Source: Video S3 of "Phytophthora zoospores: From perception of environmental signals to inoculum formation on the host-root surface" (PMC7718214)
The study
The authors review how soil, microbes and host plants affect the behaviour of zoospores, the swimming cells of Phytophthora, a plant pathogen. Each zoospore is a single cell without a wall, driven by two flagella.

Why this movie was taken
It illustrates zoospore behaviour at a host root in porous soil. Small bright dots in the greyscale image are taken to be zoospores. The species is probably P. parasitica, and the signal is probably the cytoplasmic dye BCECF-AM used in related figure panels, but neither is stated for this movie. The host may be tomato, as in a related panel; this is also unsure. Two red lines drawn on the image border a dark band; no label explains them, though they may mark the root. Single panel. The printed clock runs from 0.00 to 15.54 s, with about 0.06 s between distinct frames (calculated). Scale bar 500 µm.

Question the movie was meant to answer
How are zoospores distributed, and how do they move, around a host root in porous soil?

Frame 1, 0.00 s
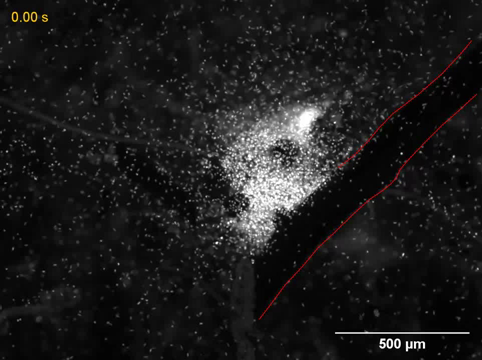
Phytophthora zoospores are wall-less, single-celled dispersal stages that swim in soil water with two flagella. From other work, the anterior one bears hairs and gives most of the thrust, while the smoother posterior one adds a little and pauses during turns (PMC9068220). Zoospores live on stored reserves, follow root-released sugars, amino acids and other cues as well as electric fields, then shed or retract their flagella, build a wall and encyst before germinating into the host. Soil grains confine them to water-filled pores, so this movie tests how that swimming plays out beside a root.

At the start the population is already very uneven. Hundreds of resolvable cells, probably dye-loaded and with many more overlapping in depth, crowd into a patch roughly 500 µm across against one flank of the dark band, probably the root, while the opposite flank and surrounding pores hold only scattered cells. Such one-sided crowding suggests a local attractant source, such as a wound or exuding zone, perhaps reinforced by cell-to-cell signalling, but trapping by pore geometry could also produce it. The cells thin out around a small gap inside the crowd, possibly a grain. The brightest clump may be densely packed zoospores or cysts, though individual cells are not resolved there. One frame cannot distinguish swimming cells from settled ones.

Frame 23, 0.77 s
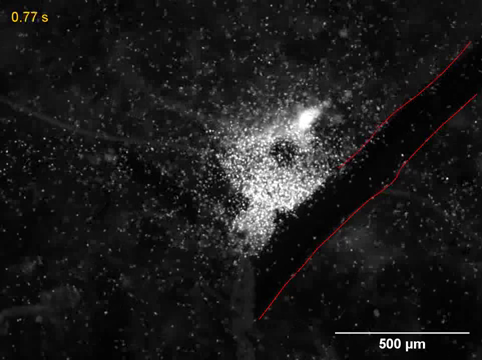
The zoospores fall into three groups: fast swimmers in the surrounding water, slow movers in the crowd, and settled cells. Cells away from the crowd run nearly straight at about 170 µm/s, close to the 177 µm/s running speed reported for P. parasitica in a thin water film (PMC9068220). Cells resolved inside the crowd shift by only about 40 µm/s along short, crooked paths. Slow, frequently redirected movement therefore already explains why the crowd keeps its outline over 0.77 s. Attractant-induced turning, collisions between crowded cells or swimming in depth could each lower this speed.

About 300 cell-sized dots outside the crowd do not move at all and are probably settled or encysted zoospores, though some may be debris. Dozens of them dot the irregular dark patch at the crowd's outer edge, including its rounded gap, so that patch is probably a grain surface with cells stuck to it. The gap inside the crowd differs: it keeps its round shape while moving cells cross it. The crowd still stops sharply at the probable root flank, as a solid barrier would impose, and the bright clump holds its place.

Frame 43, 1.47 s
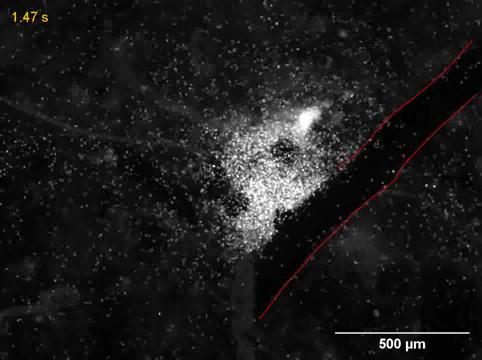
The zoospore crowd keeps its size and place beside the probable root while its members keep moving slowly, so it looks like a population held locally rather than one growing or dispersing. Crowd cells still move at about 40 µm/s and the swimmers in the soil at about 165 µm/s, with intermediate speeds near the crowd's edge. Arriving swimmers probably slow or turn more as they enter. From theory and work on bacteria, random swimmers accumulate where they slow down (PMC6092124), so slowing alone could help hold the crowd. Tracked swimmers on the crowd's side go in all directions, with no common drift toward or away from the root, which argues against bulk water flow carrying them.

Sparse swimmers also cross the dark band and the gap inside the crowd. They probably swim in water in front of the root and a grain, so the band excludes the dense crowd without being empty of zoospores. The outer gap is different, because most of the cells seen on it stay fixed. The bright clump stays put, as packed or encysted cells would, but its individual cells remain unresolved.

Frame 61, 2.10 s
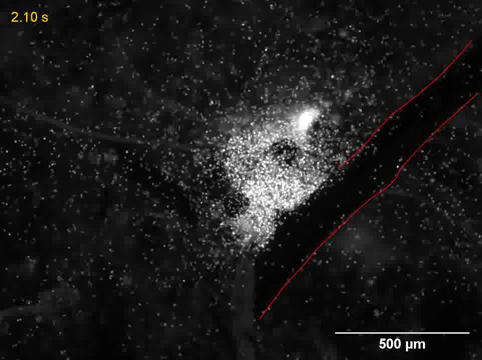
The zoospore crowd remains in a near-steady state beside the probable root, with its members rearranging but no net gathering visible. Fast swimmers in the soil could have run about 300 µm straight since the start. Crowd members, shifting at about 40 µm/s on crooked paths, would have covered far less, so the lasting edge needs no barrier on the soil side. Balanced arrival and departure may still add to it, because whole journeys in and out of the crowd are not followed.

Within the patch, zoospores stay especially dense along the probable root flank, while the side facing the soil frays into scattered cells. An attractant released at the root surface would favour this pattern, but cells also accumulate at solid boundaries without chemotaxis. The clump and both gaps stay fixed, and settled cells keep their places on the outer one. The brief haze in the crowd's lower lobe is not resolved as cells, so it is not evidence of new aggregation.

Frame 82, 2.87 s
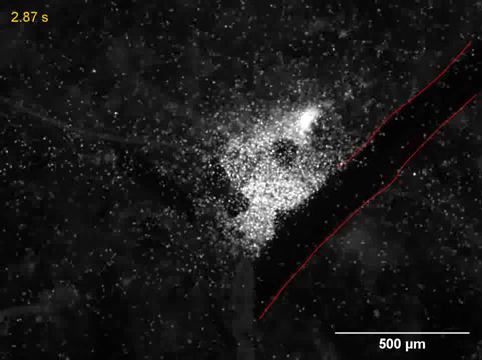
The zoospore crowd is still held beside the probable root, with no net gain or spread that stands out from the frame-to-frame variation. Its root-side border stays sharp and its densest part still lies along that flank. The speed contrast also persists, at about 40 µm/s inside against 130-150 µm/s in open soil water. Almost 3 s of this fits local retention by slow, winding movement, but does not show whether an attractant, crowding or pore geometry causes the slowing.

The crowd's lower lobe, hazy earlier, now shows a granular texture of separate cells at similar extent, so the haze was probably focus or image smoothing rather than a change in the cells. The soil-facing edge keeps an indentation above the outer gap. This belongs to the same dark patch, dotted with cells that do not move, so it is probably a neighbouring grain or another part of the same one, with zoospores settled on it. The bright clump keeps its site, size and shape; encystment there remains unproven.

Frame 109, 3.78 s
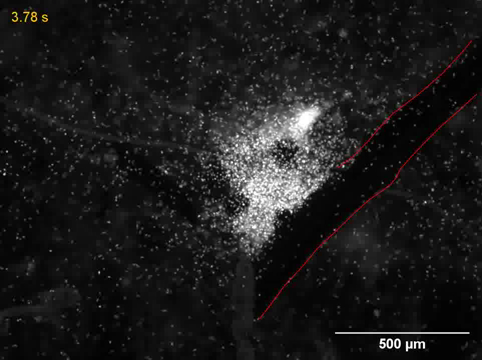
The zoospore crowd stays localised beside the probable root, with no directed outflow or arriving stream. Its root-side edge is sharp, whereas its soil-facing side grades into faster, scattered swimmers that move in all directions. Crowd cells keep to about 40 µm/s, roughly a quarter of the speed in open soil water, so the boundary on this side is probably set by where swimmers slow and turn, while the root surface physically blocks them on the other.

The central gap keeps its place with moving cells over it, still consistent with a grain that swimmers pass above or below. The outer gap also keeps its extent: signal over it varies by a few per cent, no more than at other times, and many of its cells are the same fixed ones. It therefore still looks like a surface bearing settled zoospores rather than a pore that is filling. The bright clump persists unchanged in length, so it shows neither recruitment nor dispersal. The lower lobe gains a little signal at its tip from about 3 s, probably swimmers spreading along the root.

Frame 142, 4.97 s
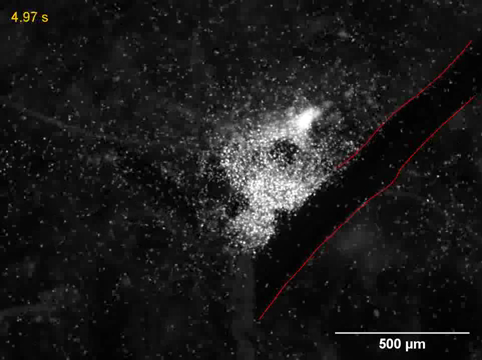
The zoospore crowd is still held against the probable root, but its members redistribute slightly within it. The lower lobe, tapered at the start of the interval, becomes rounder and fuller on its soil-facing side by about 4.3 s and stays so, joined to the main body by a neck between the outer gap and the root flank. The signal on that side rises by roughly a tenth while the whole crowd does not grow. Cells in the lobe shift at about 50 µm/s, fast enough to cover some tens of µm in this time, so swimmers may be passing through the neck into a small water-filled pocket, or slowing and turning there. No stream is visible, and local reshuffling could do the same.

The outer gap stays dark apart from its fixed cells, as a grain with settled zoospores would. The central gap likewise keeps its round outline under moving cells. The bright clump holds its site and its length of about 55-60 µm, with no sustained recruitment.

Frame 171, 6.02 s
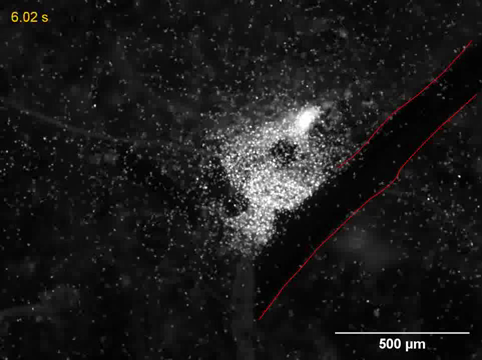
The zoospore crowd is still held at the same site beside the probable root, about 6 s after the start, while its members keep changing places at about 40 µm/s. The fuller lower lobe noted at 4.97 s starts to subside: by 6.02 s its soil-facing side is looser and more speckled, and the lobe has lost a few per cent of its signal. That fullness was probably local reshuffling rather than lasting accumulation in a pocket.

The outer gap keeps the rounded lower margin it has had from the start, with zoospores along it and settled cells on it. This supports a grain that swimmers pass around while some adhere, although their routes around it are not traced. Swimmers in the open water speed past at about 160 µm/s, so the grain is not simply in still, cell-free water. The bright clump keeps its site and shape. Whether its core holds packed swimmers or cysts remains unresolved.

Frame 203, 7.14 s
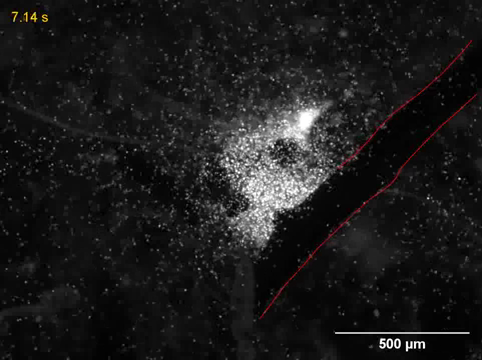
The zoospore crowd is still retained against the probable root, but its lower lobe thins. The lobe loses signal on its soil-facing side and at its tip from about 6.5 s, so it looks smaller and more sharply edged by 7.14 s because outlying cells have gone from it, not because more have gathered. It has now filled once and emptied again without the whole crowd growing, which fits slow local exchange with the neighbouring water or the main body. The cells that left the lobe cannot be traced to a destination.

The bright clump keeps a fixed, short wedge shape about 57 µm long, pointing away from the crowd roughly along the root. Small changes at its margin come and go as moving cells pass, while the dense core does not shift. A stable core of packed or encysted cells with swimmers around it would look like this, and so would a small pore or surface crowded with cells. Both gaps stay put, still fitting grains.

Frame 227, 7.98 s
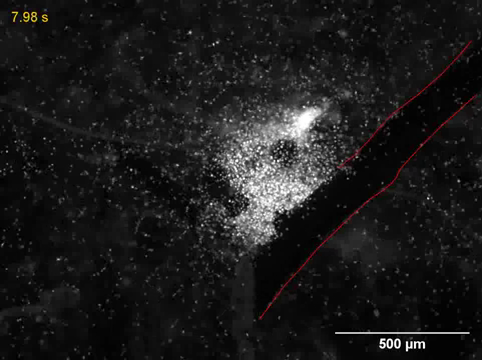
The zoospore crowd stays retained beside the probable root, with no new structure forming. The bright clump keeps the same wedge and short arm that it has had since the start, pointing away from the crowd and roughly along the root, and its length stays within a few µm. Such constancy, while neighbouring swimmers change place every frame, suggests that most cells in the clump are settled or tightly held. It could mark cysts, packed swimmers in a small pore, or cells on a grain; the signal is too dense and bright to tell them apart.

The lower lobe has lost its pointed tip and is blunter, as the thinning seen at 7.14 s continues there, again without growth of the crowd. A few more cells lie on the soil side of the outer gap at the end of the interval. Zoospores in the crowd still move at about 40 µm/s against about 165 µm/s in open water, so slow local exchange can account for these shifts.

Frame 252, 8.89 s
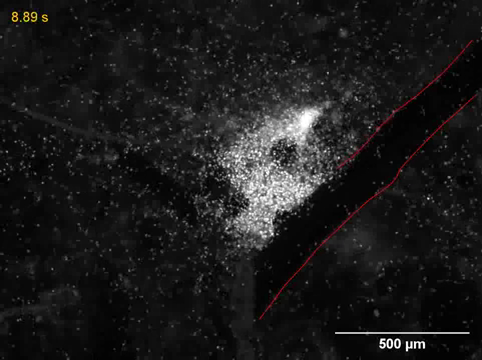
The zoospore crowd is still held against the probable root nearly 9 s in, its members reshuffling without net gain or spread. The bright clump and its arm keep their shape, beside a darker pocket on the root-facing side that swimmers cross sparsely. Zoospores may be packed along the edge of a grain there, or in a water-filled crevice, either of which would hold the arm in one place. This favours a space set by the soil over a stream of cells leaving the crowd, though single cells within the arm remain unresolved.

The central gap stays round with moving cells across it, as a fixed grain would. The lower lobe recovers some cells on its soil-facing side while its tip stays thin, so its shape shifts a little without overall filling. A loose scatter beside the outer gap thins again by 8.89 s. These small exchanges fit cells that move slowly and turn often, rather than directed movement.

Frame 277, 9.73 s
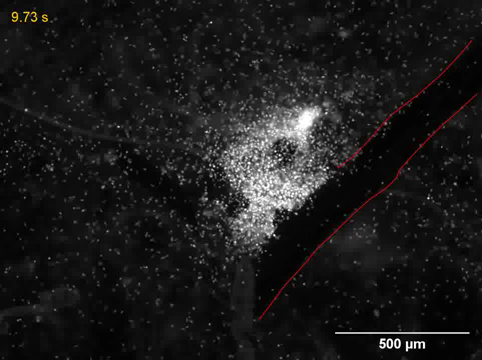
The zoospore crowd shows no new gathering over this interval: its members keep swapping places while its extent beside the probable root stays the same. Crowd cells still move at about 40 µm/s and open-water swimmers at about 140-155 µm/s. Nearly 10 s of this contrast continues to fit retention by slow, winding movement. The crowd's signal is now about a tenth below its starting level; single cells elsewhere dim by several per cent too, so dye bleaching explains much of this and any net loss of cells is small.

The bright clump's arm keeps its place and direction, and scattered cells still cross the darker pocket beside it. That persistence supports cells held against a fixed soil feature rather than a passing stream. The crowd's root-side border also keeps its step between the main body and the lower lobe while cells reshuffle behind it, so a solid surface probably sets this contour. Encystment remains untestable in the clump, because its cells are unresolved.

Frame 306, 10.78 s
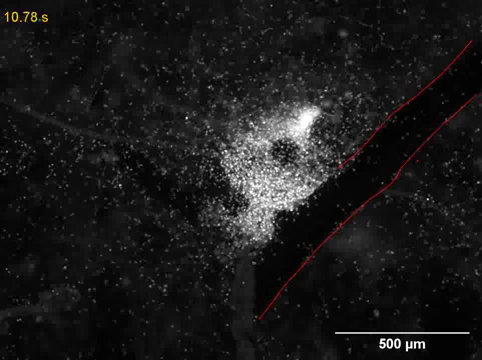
The zoospore crowd remains held against the probable root, but its members spread a little further around the outer gap. From about 9.9 s more cells lie on the gap's soil-facing and lower sides, and by 10.78 s they form a loose cuff joined to the lower lobe, while the gap itself stays dark apart from the cells settled on it. Zoospores from the lobe are probably working round a grain into the adjoining pore water, though cells arriving from the soil would look the same. The change is under a tenth in signal, and a similar cuff had come and gone near 8 s, so it is not yet net recruitment.

The central gap also keeps a clear, round rim with separate cells moving over it. The bright clump keeps its arm, while its bridge along the central gap brightens from about 10 s and stays slightly brighter, as motile cells moving beside a stable core would allow. The step in the root-side border persists, fitting a solid surface.

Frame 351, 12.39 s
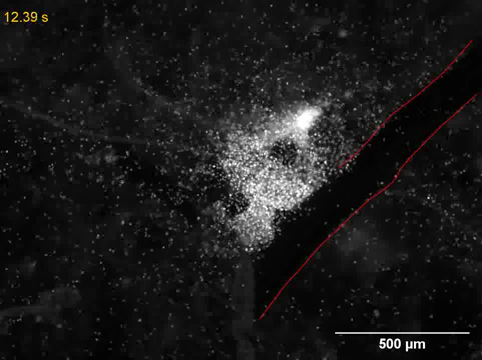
The zoospore crowd remains held against the probable root, but its members regroup around the outer gap. The loose cuff seen at 10.78 s thins on the soil-facing side, while the tip of the lower lobe, thin at about 11 s, fills again by 12.39 s and gives the lobe a rounded, bulb-like outline. The lobe as a whole gains almost nothing, so this is a change of shape, with cells moving toward the root-side tip and fewer on the soil side. The cuff was therefore a passing redistribution rather than the start of lasting spread into the adjoining pore.

The lobe stays joined to the main body by a neck between the outer gap and the root flank. Its cells move at about 50 µm/s, so short-range exchange through this space, bounded by fixed surfaces, could reshape it within a second. Chemotactic turning could still help hold them there. The bright clump's arm persists while its bridge beside the central gap dims, as motile cells around a stable core would allow.

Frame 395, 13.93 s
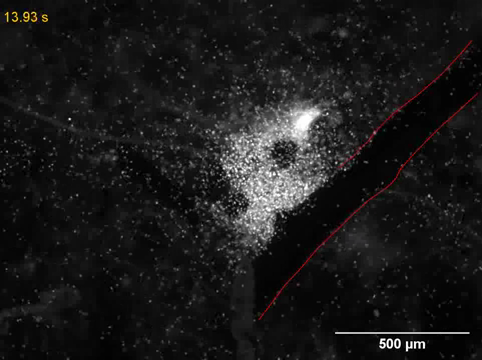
A zoospore now settles in view: in the soil water away from the crowd, one swimmer moves in, stops at about 12.7 s and has not moved again by 13.93 s. This adds one to the hundreds of fixed cells already there. It shows stopping, which can precede encystment, but not the building of a wall.

The crowd itself is still retained beside the probable root. Its lower lobe loses some cells on its soil-facing side, so the bulb of 12.39 s becomes a narrower lobe fraying into separate cells at its tip. The bulb was another passing redistribution by slow movers, and the neck beside the outer gap persists. The bright clump keeps its wedge and short arm, whose root-facing side has been slightly concave along the sparsely populated pocket throughout. The bridge to the central gap brightens from about 13.2 s, probably as motile cells pass beside a stable core. The central gap likewise keeps its round rim. None of this amounts to net recruitment, and encystment in the clump remains unresolved.

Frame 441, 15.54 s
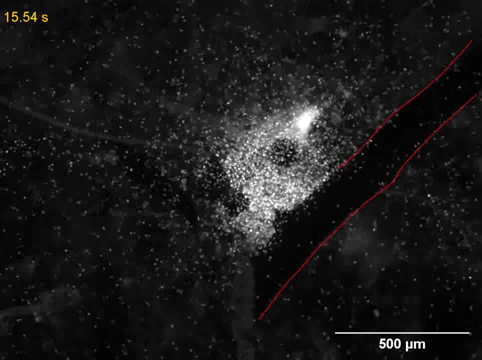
The zoospore crowd ends the 15.5 s record still held against one flank of the probable root, its members rearranging without net gathering. They still move at about 40 µm/s, roughly a quarter of the speed of swimmers in the open soil water. The crowd's signal ends about 15% below its start and the lower lobe's slightly lower still. Single cells elsewhere dim by 8-10%, so bleaching accounts for much of this, but a small net loss from the crowd is possible.

The bright clump keeps the same wedge and arm, about 57 µm long, to the end, which favours a held or settled core. The lower lobe narrows on its soil side, while the step in the root-side border and both gaps persist, with swimmers over the central gap and settled cells on the outer one. Fixed surfaces probably shape where these cells collect. The movie thus shows a patchy, one-sided population with local turnover, held together by slow, winding movement. Chemotactic turning toward a root source could cause that slowing, as could crowding or tight pores, and the crowd's initial assembly and any encystment are not shown.

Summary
Phytophthora zoospores swim through soil water with two flagella and, from other work, find hosts through root-released chemicals and electric fields. Here a dense crowd, roughly 500 µm long, already lies against one flank of the probable root at 0.00 s and keeps its place to 15.54 s. Cells in the surrounding water run nearly straight at about 160 µm/s. Speed falls toward the crowd, to about 95 µm/s some 300 µm from its centre and 40 µm/s inside, where paths are crooked. Slow, winding movement can therefore retain the crowd, as random swimmers accumulate where they slow (PMC6092124). Glutamate makes Phytophthora zoospores turn more often without changing their running speed (PMC11554144), so an attractant could act this way; collisions, tight pores or swimming in depth are alternatives.

Hundreds of other cells do not move and are probably settled, many on a dark patch at the crowd's outer edge; one swimmer in the soil stops at about 12.7 s and stays. The lower lobe fills by about 4.5 s, thins from about 6 s and later changes shape slightly. The bright clump keeps its wedge, about 57 µm long, throughout. The crowd dims by about 15%, much of it probably bleaching.

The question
The movie answers most of it. Distribution is clear: zoospores are strongly clustered on one flank of the probable root, with scattered cells in the surrounding space and few over the root band itself. The frames at 0.00, 2.87, 7.14, 9.73 and 15.54 s all show this. Movement is also readable: fast, straight swimmers in open water, slow, turning cells in the crowd, and fixed cells on grain surfaces, in every interval. On the crowd's side there is no net flow toward or away from it. On the opposite flank, tracks show a weak average drift of about 25 µm/s away from the root, whose cause is unknown. The movie does not show how the crowd assembled, whether chemotaxis holds it, or whether cells encyst. The root and grain identities are also inferred.

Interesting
1. The crowd's lower tip meets a faint strand, roughly 80 µm wide, beside the probable root. If this is a lateral root, its junction could leak attractants, as emergence sites do in other plants. Low confidence; it could be debris or a fibre. Test by staining the root and comparing zoospore counts at junctions, wounds and intact flanks.

2. Zoospores slow about fourfold from open water to the crowd. Frequent turning near an attractant or mutual crowding could each do this. In potassium-induced aggregates, most cells stayed motile, with rotation or short erratic displacements (PMC7409359). High confidence in the slowing, low in its cause. Test by tracking sparsely labelled cells inside unlabelled crowds of varied density, with and without root exudate.

3. Fixed cells gather on the dark patch beside the crowd, and the bright clump never changes shape. Both may be settled or encysted cells, whose signals could recruit others. Moderate confidence in settling, low in cysts. Test with a cell-wall stain such as calcofluor white and longer confocal imaging.

